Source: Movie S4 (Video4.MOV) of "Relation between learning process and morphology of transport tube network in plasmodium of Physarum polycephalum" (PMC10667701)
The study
The authors let plasmodia of the slime mould Physarum polycephalum, a giant multinucleate single cell, cross an agar bridge from a start block to a goal block once a day for several days, and study the network of transport tubes (veins carrying cytoplasm) inside the cell. Bridges contain quinine, an aversive chemical, or nothing (control).

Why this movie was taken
It films the goal block in the quinine experiment (0.5 mM in the bridge). Four panels, left to right, are Days 1 to 4; each day's covered goal block becomes the next day's start block. Each disc is a round oat-extract agar block, 18 mm across; the bridge joins it from below. Transmitted yellow light, no dye; grey levels adjusted linearly. Images were recorded every 5 min. The clock in each panel is network time in minutes, negative, counting towards 0 at the end of that day's network formation; clocks differ between panels. About 18 h is shown. No scale bar.

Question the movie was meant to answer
How does the plasmodium occupy the goal block, what tube network forms there, and does it differ between days?

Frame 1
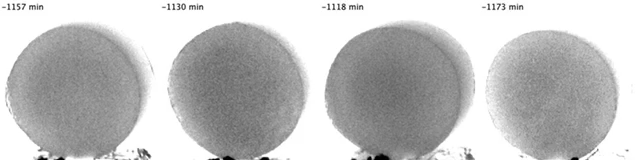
The Physarum plasmodium is a single giant cell in which many nuclei share one cytoplasm. Its outer gel layer contains actin and myosin that contract rhythmically, in other work with a period of about one to two minutes (PMC10234634), driving the fluid endoplasm back and forth through tubes. Net transport feeds a fan-like advancing front, while behind it the sheet resolves into veins: channels carrying strong flow generally thicken and weakly used ones are resorbed. The images followed here are 2 min apart by their clocks, about as long as one contraction, so single contractions cannot be followed, only their cumulative result in growth and remodelling.

The oat-extract block is the nutrient reward beyond a bridge containing aversive quinine. Because each day's cell seeds the next crossing, the four days test whether repeated exposure changes how the cell occupies the block and builds its network there.

At this point all four goal blocks appear uncolonised: the agar is evenly grainy, with no front, branches or veins, and the close-up of the Day 4 block shows none either. The smooth shading comes from the agar and lighting. Dark, light-absorbing patches at the bridge junction may be plasmodium arriving, but could equally be the bridge's edge; growth onto the disc would decide. The clocks place this roughly 19 h before network formation ends.

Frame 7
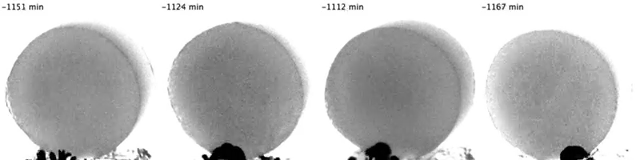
The plasmodium is reaching the goal blocks: the dark patches at the bridge junction have grown, which settles the earlier doubt that they might only be the bridge's edge. On Days 2, 3 and 4 the cell pushes a rounded, lobed front onto or against the oat agar. Day 2 spreads widest, advancing about 1-2 mm judged against the 18 mm disc, while Day 4 goes from a speck to a compact lobe. On Day 1 the cell extends several narrow fingers that have barely gained ground.

The fronts block nearly all the light, so they are probably thick with endoplasm driven in by contractions farther back, where the gel cortex yields at the tips. No veins are resolved yet. Fingers on Day 1 versus broader lobes later could reflect quinine experience, but one front per day cannot show that. The rest of each disc remains unoccupied.

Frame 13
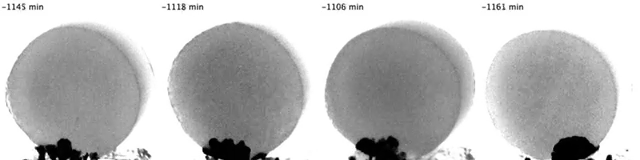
The cell is now moving onto all four oat blocks, and its front changes shape as it goes. On Day 1 the separate fingers widen and join into a knobbly front, gaining roughly 1.5 mm in 6 min. On Days 2 and 3 the single domes divide into several lobes as they advance about 1 mm and widen. The Day 4 cell keeps a smoother fan, which broadens from nearly 4 to about 6 mm.

Such lobing probably arises where the actin-rich gel cortex yields unevenly: endoplasm pushed from behind fills the weaker spots, while stiffer cortex between them lags. Neighbouring tips belong to one cell and can merge freely, so fingers and sheets may be passing states of the same front. This weakens my suggestion that Day 1 fingers reflected inexperience with quinine. Nutrients may encourage spreading, but these frames cannot separate that from supply across the bridge. The fronts remain opaque, with no visible veins.

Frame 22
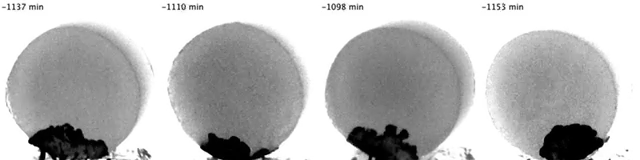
The cell is starting to separate into a thick leading margin and a thinner rear. On Days 1 and 3 paler patches open behind a still opaque rim. The endoplasm probably collects at the rim, where the cortex yields, while the region behind drains, though some patches could be agar enclosed as lobes fuse. This is the usual precursor of veins, but no continuous tube is resolved.

The Day 1 cell gains about 2 mm in 8 min. Its side finger joins the main front, which now spans roughly 10 mm, supporting the idea that fingers are a passing state. On Day 3 the cell sends out knobbly branches, while on Day 4 its opaque fan doubles in area and its edge becomes scalloped. The Day 2 cell gains least, about 1 mm, keeping one prominent lobe and extending low along the side of the block. Such a pause may reflect endoplasm going elsewhere or weaker supply across the bridge. Dense plasmodium now covers most agar on Day 4, about 33 mm², against 29 on Day 1, 26 on Day 3 and 18 on Day 2. Entry therefore does not quicken steadily with repeated quinine crossings.

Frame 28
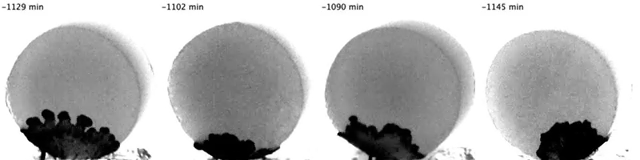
The Day 1 cell has gone back from a merged front to separate fingers, so fingering is reversible and does not simply give way to a sheet. From the knobbly margin it pushes out a row of rounded heads, each about 1.5 mm wide; the leading ones gain roughly 2 mm in 8 min. The necks behind several heads become paler and thinner, so endoplasm probably streams through them and collects at the tips, where the cortex yields. Once a tip leads, easier flow into it may reinforce its lead. The necks could become veins, but none is yet a defined tube.

Elsewhere the cell fills in more than it advances. On Day 2 its lobes merge with the low side extension, and on Day 3 gaps between branches close while one knob stays prominent. The Day 4 fan widens with a bumpy edge.

The paler interior patches fade and return on Days 1 and 3, so I was too quick to treat them as vein precursors: they may only be shifting cytoplasm thickness.

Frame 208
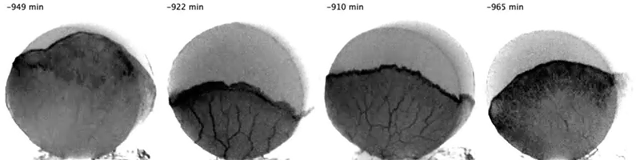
In the 180 min since the last note, the plasmodium has spread from a thick clump into a thin, continuous sheet. Day 1 covers most of its block (about 94%), Day 4 about three quarters, Day 3 about 64% and Day 2 half. The Day 1 fingers have merged into one gently curved edge.

After creeping forward at about 3-4 mm per hour, the fronts have begun to stop and start. Day 3's edge has stood still for about 40 min and those of Days 1 and 4 for about 20 min, while Day 2's has just resumed after a similar halt.

Behind a thick rim, the Day 2 and 3 cells show defined veins: trees that join toward the bridge and branch finely toward the front. This layout suits distributing endoplasm from one inlet to a wide margin. The veins come and go. On Day 1 they were clear around -1065, lost by -1030, back by -1000 and have faded again as a broad dense zone built up behind the halted front; on Day 4 they faded in the same way, while on Days 2 and 3 they re-emerged. Cytoplasm probably shifts between sheet, front and tubes in slow waves lasting about an hour. Vein differences between days are therefore partly phase, not evidence of learning. Day 1's lead argues against quinine experience speeding occupation.

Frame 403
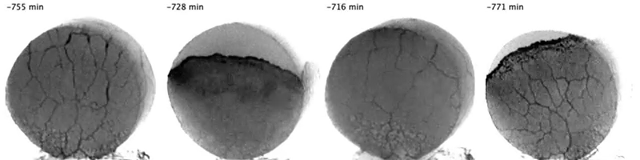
The cell has been advancing in surges rather than steadily, and is now moving from invading the agar to plumbing it. On Days 2, 3 and 4 the front repeatedly halted for up to an hour, then moved forward a few millimetres in 20-30 min. Veins behind it waxed and waned with it, every 65-95 min: they stood out most 5-30 min before the front moved fastest, then blurred into the sheet as a dense zone rebuilt at the edge. Perhaps tubes deliver the endoplasm for each surge and then empty into the new sheet.

Day 1 covered its block by about -890, and a thin film then spilled over the far rim, with small patches beyond it by -815. Day 3 finished much later, shortly before this moment. Veins run from bridge to far edge, cross-linked into loops on Day 1 and thinner and sparser on Day 3.

The Day 4 cell is nearly across. Over the last 26 min its broad opaque rim thins into a granular mesh, while a sparse tree behind it becomes a looped network; endoplasm stored at the front is probably draining back into tubes. The Day 2 front has gained about 4 mm, but has halted again behind a dense zone, with its veins faded.

Day 1 veins fade and return along the same routes within minutes, so their filling fluctuates more than their layout. Coverage does not rise steadily with training day.

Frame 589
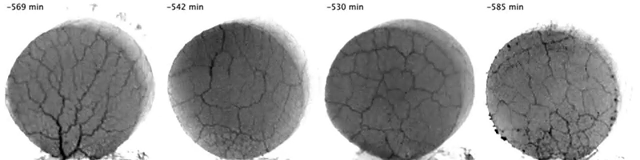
With all four blocks occupied, the plasmodium is reorganising its tubes rather than advancing. Day 4 completed its crossing around -720 and Day 2 only around -630. Before that last surge, Day 2's dense frontal zone detached and swept about 3 mm back toward the bridge in 16 min, and veins reappeared as it passed; cytoplasm stored at the front was probably returning to the rear. Where the Day 2 and Day 4 fronts had last halted, the cells left a thick transverse vein in the margin's place as new sheet spread beyond it. The stalled rim seems to have become a collecting tube.

The Day 1 cell has built a hierarchy: a few thick trunks at the bridge junction branch finely toward the margin. Strong flow through this one inlet probably reinforces the trunks, since wider tubes resist flow less. The Day 3 cell instead forms a polygonal mesh without a dominant trunk.

On Days 2 and 4 whole vein sets fade and refill along much the same routes within about 10 min, though sampling every 2 min may distort that rhythm. Cells are also leaving the food: Day 1 has small dense tips moving beyond its far rim since about -580, and Day 4 has dense beads along its edge that are possibly lobes probing for a way off.

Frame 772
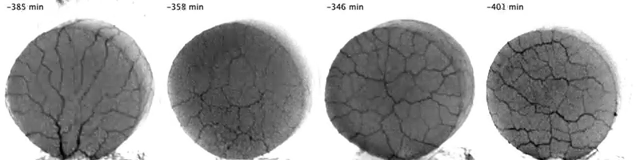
Over these three hours the plasmodia have been refining their networks, and how far each has settled does not follow training day. The Day 1 cell has pruned: many fine side branches are gone, while two trunks from the bridge feed a few long veins reaching the far margin. The trunks stay dark over the last half hour even when the finer veins briefly blur. Stronger flow probably maintains these tubes while weakly used ones are resorbed. That cell is also foraging beyond its block: from about -460 dense tips swell at the far side and move outward, and another set is leaving now. Long veins reaching the margin may partly serve this outflow. The Day 3 mesh keeps its polygons but now centres on a junction joined to the bridge, though its veins still dim and refill.

The Day 2 and Day 4 cells remain labile. The thick vein near Day 2's far edge has gone, and a loop beside its centre fills and empties within minutes. On Day 4, transverse and lengthwise routes take turns being prominent, so I overstated refilling along the same routes: flow probably switches between alternatives. Day 4's edge beads have nearly all withdrawn; one briefly swelled and shrank, consistent with probing lobes.

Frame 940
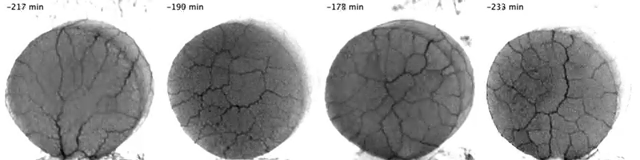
The Day 1 cell has made its largest excursion off the food. From about -315 dense tips appeared beside the block, and between -265 and -233 they spread into a broad scalloped front beyond the far rim that moved out of view, leaving only thin traces and a fine strand on the rim. The Day 3 cell follows from about -225 with a smaller fan on fine strands beyond its far edge. Occupation ended long before, so a covered, nutrient block does not hold the whole cell.

Inside, flow is still redistributed among existing tubes. The Day 4 cell's competing transverse routes have given way to one lengthwise trunk from bridge to far edge, prominent through most of the last half hour while oblique veins beside it wax and wane; its edge beads swelled again around -380 to -285 and withdrew. The Day 1 cell now relies mainly on one trunk and its branches; the second has weakened beyond its base, so I called that pair settled too early. The Day 2 cell retains its loop, with a thicker segment nearest the bridge.

In the Day 3 cell, nearly all veins vanish and then return along recognisable routes within about 10 min, now favouring one toward the far margin, where its fan left. Probably the tubes emptied into the surrounding sheet, so a faded vein need not have been resorbed. Trunk dominance on both Days 1 and 4 still shows no trend with training.

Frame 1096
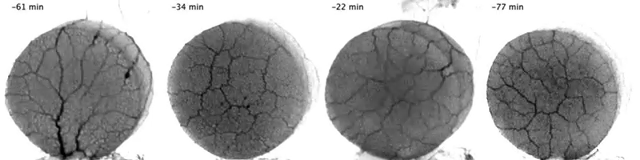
The Day 3 cell is sending a second wave beyond its food. Past the far edge of its block a dense fan appears at about -58, grows and spreads over half an hour, and is joined to the rim by a thin strand; strands were already present beyond one flank of the block from about -125. Inside, that cell's veins converge toward that flank by about -100, some 40 min before this fan appeared. The fan therefore did not start the convergence; endoplasm was probably already drawn that way by the earlier strands, although the veins may equally have set where the cell left. Day 1 keeps fine strands off its far edge after its own excursion, and a dense knot sits on a marginal vein, perhaps cytoplasm pooled there.

Day 1's main trunk thickens at the bridge and its second trunk darkens again, so I was wrong to read that one as weakening for good. The Day 4 trunk has lost its dominance. Prominence passes between transverse, lengthwise and oblique veins within minutes, yet the central junctions stay put: flow switches over a fairly stable scaffold. Day 2 keeps its mesh, with a few dense spots of unknown nature. Still no ordered trend with training.

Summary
The *Physarum* plasmodium is one cell whose contractile actin-myosin cortex, as known from other work, pumps endoplasm through tubes that generally widen with strong flow and shrink with disuse. It entered all four oat blocks within about 6 min of the movie's start, which is aligned to the beginning of covering, as opaque lobes and fingers that repeatedly merged and split. Within three hours it was a thin sheet, its front creeping at about 3-4 mm per hour and then moving in surges. Day 1 covered its block by about -890, Day 3 by about -730, Day 4 by about -720 and Day 2 by about -630.

The cell then remodelled its tubes. By -385, Day 1 had pruned to a tree with thick trunks at the bridge, while the others kept looped meshes whose veins dimmed and refilled over minutes. Cells also left the covered food: Day 1 in several waves, the largest at about -265 to -233, and Day 3 from about -225 and again from -58. Single contractions and flow were not resolved, so their roles are inferred.

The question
How the cell occupies the block is clear: lobed entry, a sheet advancing in surges while veins come and go behind it, full cover, then remodelling and excursions. The networks also differ: Day 1 is a tree fed from the bridge, while Days 2 to 4 are mainly meshes.

Whether quinine experience causes this is not answered. Coverage was fastest on Day 1, slowest on Day 2 and intermediate on Days 3 and 4. The control film also slows, from about 200 min on Days 1 and 2 to nearly 400 on Day 4, so slowing does not need quinine. Network form separates the films better: all four control days have one or two bridge-fed trunks by about 770 min after entry, as does quinine Day 1, but quinine Days 2 and 3 have much fainter ones and Day 4 is intermediate. This would fit an effect of quinine history, since habituation to quinine over five days is reported elsewhere (PMC10770251). But there is one cell per day, grey levels were adjusted, and veins fluctuate. Every panel stops 22 to 77 min before clock 0, so the final network is not shown.

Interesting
First, front and veins cycled together every 65-95 min on quinine Days 2 to 4. The edge halted, veins sharpened, the front surged within 5-30 min, and the veins then blurred while a dense zone rebuilt at the edge. Control Day 4 shows similar halts and surges, so quinine in the bridge is not required. On Day 2 one dense zone swept back about 3 mm in 16 min, and the halted rims of Days 2 and 4 became transverse veins. I am confident of the sequence, not of its cause. Imaging thickness, flow and actin across whole margins would test whether tubes load each surge.

Second, entire vein sets faded and returned within minutes along recognisable routes, so a single snapshot misjudges the network. On Day 1 the central veins blurred while the trunks stayed dark, so lighting alone does not explain it; video compression may exaggerate it. Cytoplasm probably shifts between tubes and sheet. Seconds-resolution flow tracking would test this.

Third, Day 3's veins converged on one flank by about -100, some 40 min before the last fan appeared, with strands already beyond that flank. Outflow through those strands may redraw the network, or the veins may set the exit. Control cells also left their blocks, so excursions are not a response to quinine alone. Placing or removing an outside attractant and timing vein changes would separate these.

